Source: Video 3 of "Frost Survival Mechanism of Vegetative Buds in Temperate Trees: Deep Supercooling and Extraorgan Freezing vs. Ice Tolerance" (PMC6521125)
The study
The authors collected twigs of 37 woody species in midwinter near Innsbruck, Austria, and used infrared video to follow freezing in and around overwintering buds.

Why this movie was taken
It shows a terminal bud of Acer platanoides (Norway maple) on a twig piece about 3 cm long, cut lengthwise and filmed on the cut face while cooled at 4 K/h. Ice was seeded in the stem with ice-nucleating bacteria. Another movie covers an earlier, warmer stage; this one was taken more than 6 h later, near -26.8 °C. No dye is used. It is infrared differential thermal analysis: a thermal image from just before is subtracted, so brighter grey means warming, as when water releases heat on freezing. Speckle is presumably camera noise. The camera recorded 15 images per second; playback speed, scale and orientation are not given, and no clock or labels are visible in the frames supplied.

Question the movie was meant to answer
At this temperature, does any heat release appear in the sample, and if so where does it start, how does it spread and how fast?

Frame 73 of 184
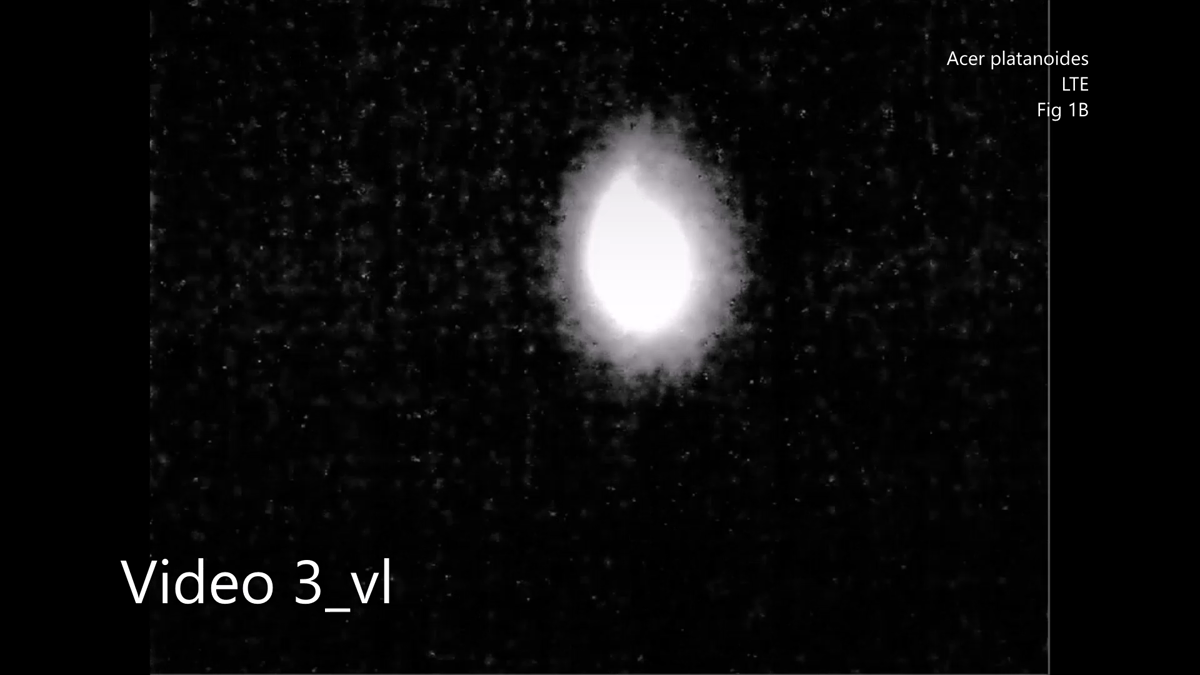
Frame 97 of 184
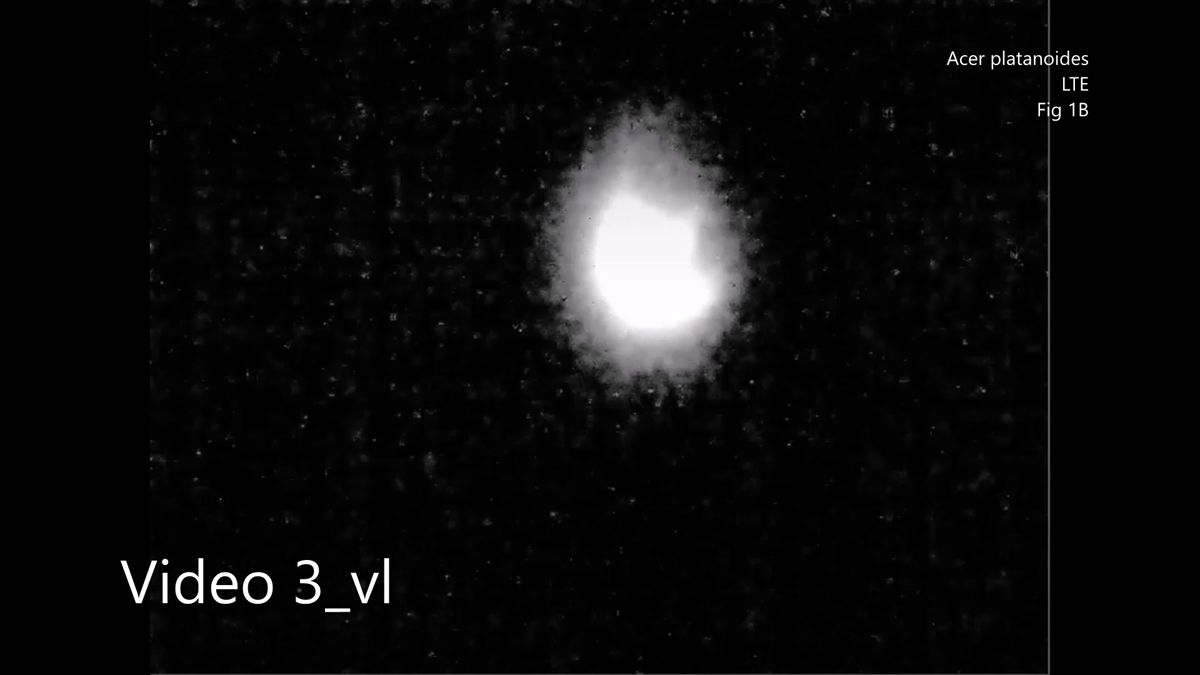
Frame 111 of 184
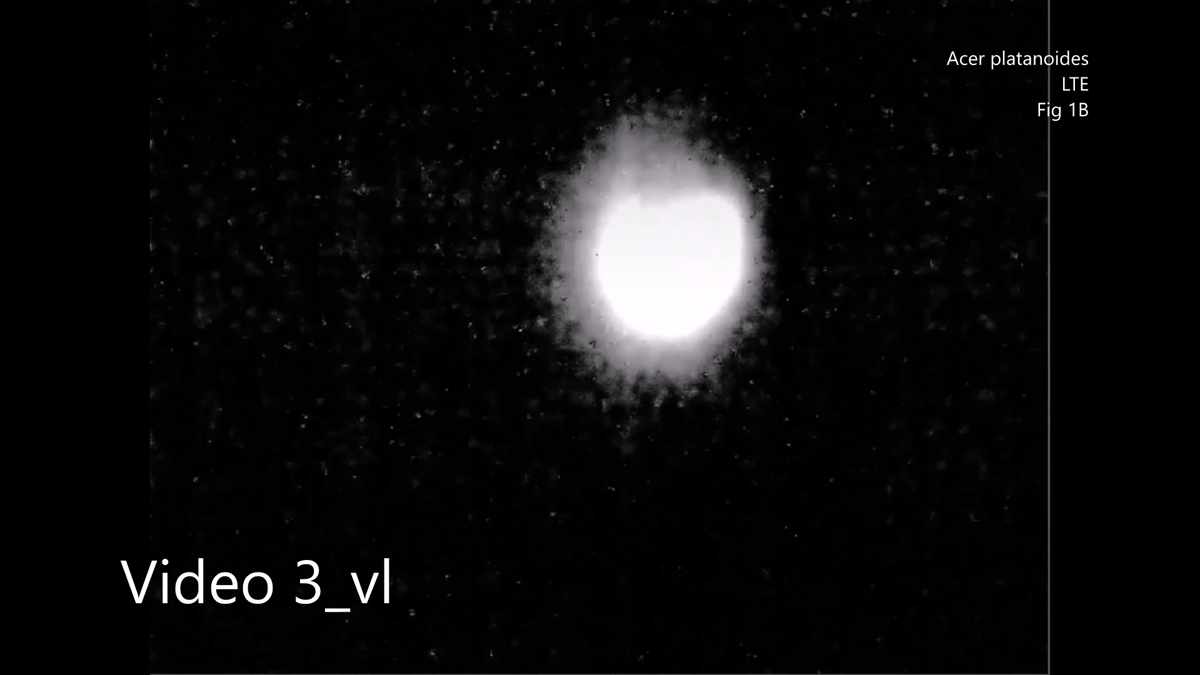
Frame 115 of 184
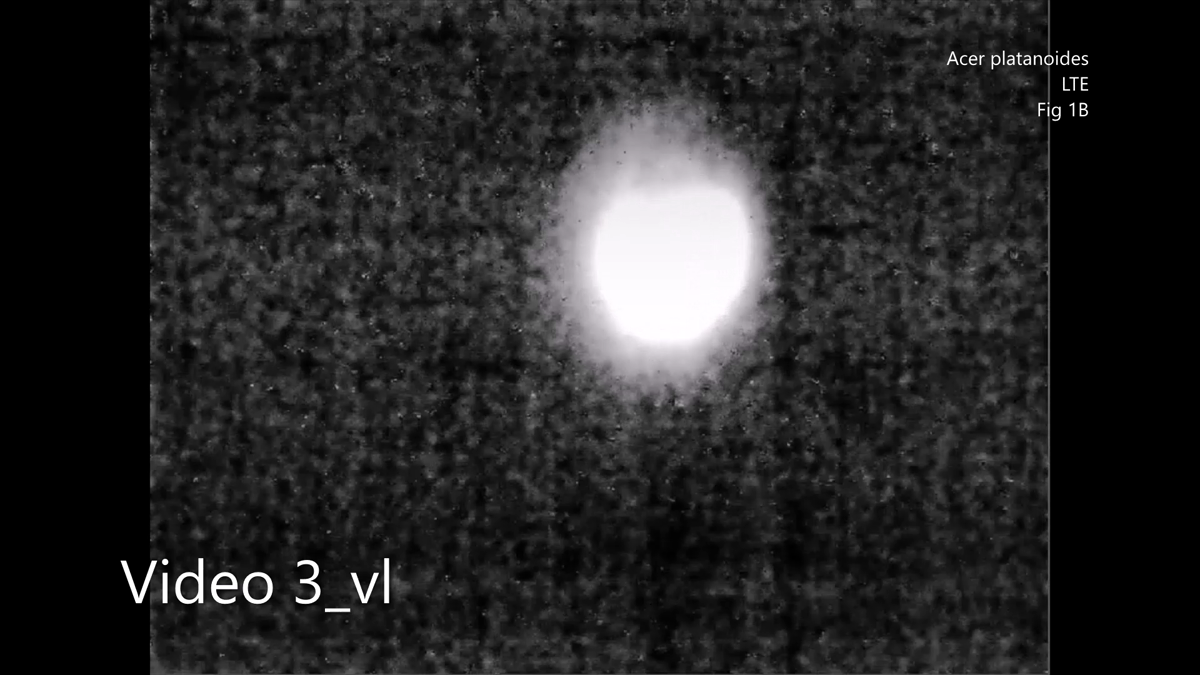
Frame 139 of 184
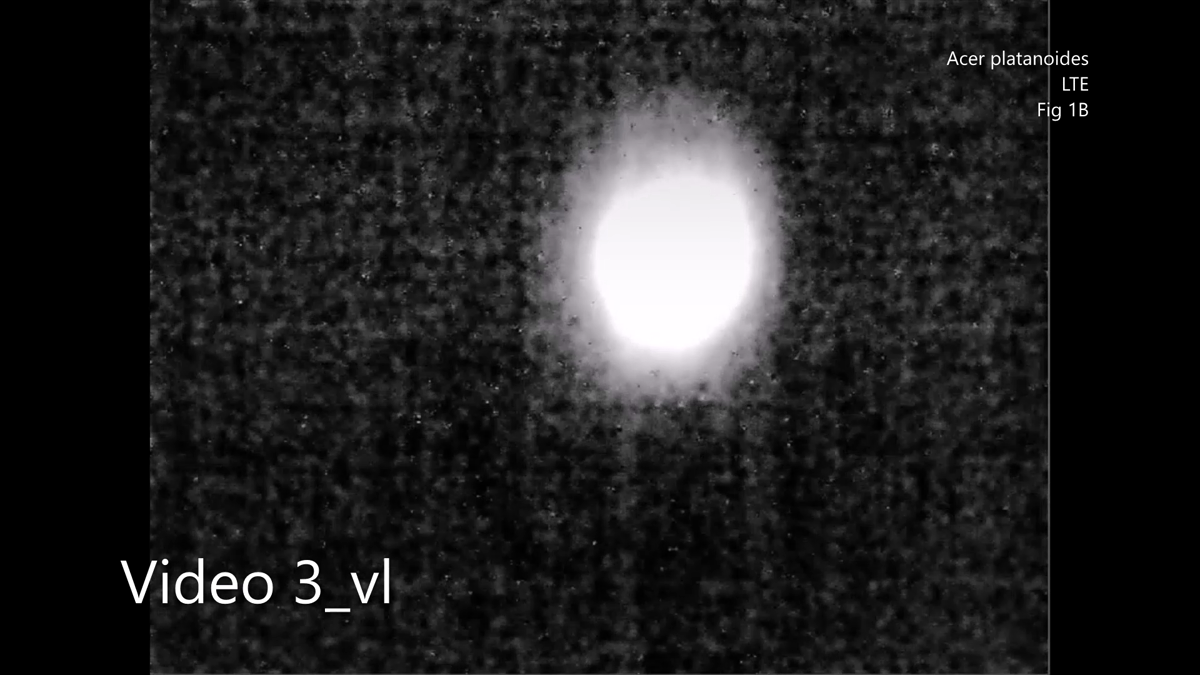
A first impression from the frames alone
A second supercooled unit freezes after a long pause, although its neighbour is already ice-filled and has warmed it. Seen: the first unit fills by about frame 25 and then shows only smooth spread. A new sharp bulge appears on one flank at the basal end between frames 89 and 94, and this flank is filled by about 109-111. The two bursts last a similar number of frames (about 20), with a pause about three times as long. Established: ice spreads fast through connected supercooled water, and warming makes independent nucleation less likely. Inference: a partial ice barrier separates the units, possibly two leaf primordia or leaf and axis. It may have been crossed late, or ice may have entered a second time from the bud base. Pressure or tearing from ice expansion in the first unit could have opened the path. Survival might then be decided unit by unit rather than bud by bud.

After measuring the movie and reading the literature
One maple bud froze in two steps
In the one cut Norway maple bud filmed at about −27 °C, part of the inner bud froze in roughly 1.5 s, visible spreading then stalled for about 4–5 s, and a second burst froze the tissue beside it; what held the ice back is untested.

In the one maple bud recorded, lethal freezing came in two steps (1 of 1 event; no replicate exists in the paper's movies). Three tests that a barrier claim needs could not be run: anatomy registered to the heat image, other or intact buds, and a view below the cut face.

Ice appears at frames 5–7 low in the inner bud, a second lobe lights by frame 11, and the front closes round a dark core, filling one unit by 25–27. In the frames printed from 75 to 91 its right edge still lies at x about 688–692, and no pixel beyond x=695 is near-saturated until 91. A bulge then appears at the right, level with the first nucleation spot, and the front closes round a second notch; 4665 pixels are filled there by 111. Display scaling does not explain it: the right flank brightens by 7.4 grey levels per frame while the left dims, and the paper's unsaturated +7 s panel shows the second loop.

Some measurements soften the picture. The lower right rises slightly from about frame 83, so the onset is less sharp than it looks. A display change at 97 coincides with the sharpening of the upper corner. Figure times give a pause of about 4–4.5 s, but the +0.1 s label does not fit that scale. Bud-outline symmetry puts the two units either side of x=673–686, yet stem-based estimates disagree (754; 636–660), so calling them two halves, or two opposite leaf primordia, is a guess.

Why the delay? About 5 mK of cooling separates the bursts, and the second starts touching the first. Independent nucleation would be a large coincidence, and points below the bud stay unchanged, which argues against stem re-entry. Late passage of ice from the first unit is the best inference. A partial barrier (about 55%) and a slow continuous path under the cut face (about 30%) cannot be told apart; the distant lobe at frame 11 shows ice can surface away from its start. Pressure, tearing and the razor cut are untested. Survival unit by unit is not supported.

The paper plots the second burst in Fig 1B but describes one rapid spread. The nearest opened work is grapevine, where a secondary bud freezes separately; Rhododendron florets, bamboo leaf units and wheat leaves behave similarly. What remains new is a two-step burst, seconds apart, within one vegetative bud: a single, undescribed case of a known kind.

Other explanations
1. Slow, narrow but continuous ice path below the cut face, re-emerging on the right, with no barrier: ~30%. FOR: surface-only view; inside burst 1 the upper lobe lit between frames 9 and 11 about 70 px from the first spot and brighter than the neck joining them, so ice in this bud can surface at a distance; gradual rise at the lower right from about frame 83. AGAINST: the visible front stalls for about 60 frames. The movie cannot separate this from the best explanation.
2. Independent second nucleation: ~8%. AGAINST: seconds-apart timing, warming by the neighbour, contact at onset.
3. Re-entry of ice from the frozen stem: ~4%. AGAINST: three sampled points below the units show no burst-2 rise before the global step at 113; a deep route is not excluded.
4. Pressure or tearing opened the path: a sub-mechanism, no evidence either way.
5. Razor cut separated the parts: not excluded and can coexist with any of these; authors report no major effect of sectioning, data not shown.
6. Display rescale, saturation or splice: <3%. AGAINST: opposite flank slopes and Fig 1B +7 s.

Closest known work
Nearest opened: PMC6802181 (grapevine X-ray, passages): a secondary bud freezes as a separate later event and the authors infer a barrier that ice from the primary bud does not cross. Same idea; differs in being separate buds, minutes apart (32:10 and 39:14). What is left as new: a two-step burst seconds apart within one vegetative bud, imaged in 1 bud.
PMC6521125 (source, opened): same recording, plotted, not described.
PMC4373250 (Rhododendron, passages): about ten LTEs per flower bud, each matching all-or-nothing injury of a floret; flower bud, not leaves.
PMC4292310 (dwarf bamboo, passages): vein-bounded leaf units freeze separately, each flashing twice, read as upper then lower mesophyll; very similar two-step logic, different organ.
PMC5725666 (Norway spruce, passages): whole primordia freeze individually; no steps inside one in the passages read.
PMC6618773 (alder, passages): repeated small exotherms from one bud, nonlethal.
PMC8137482 (wheat, passages): leaves freeze independently in age sequence.
PMC9115472 (cranberry; search abstract only, not opened): barrier at the bud base.

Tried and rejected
Display rescaling and splices: real jumps exist (down at 97; up at 113 and 165; down at 181), but burst 2 begins before 97 and the flanks move in opposite directions. Saturation: answered by the unsaturated figure panel. Stem re-entry: no rise at sampled points before 113. Bud midline: outline rows 673–686, stem-row fit 754 and stem midpoints 636–660 disagree, so the "left half, right half" placement was downgraded. Front speed and physical size were not calculated because the 5 mm photograph could not be registered. The other movies contain no comparable event.

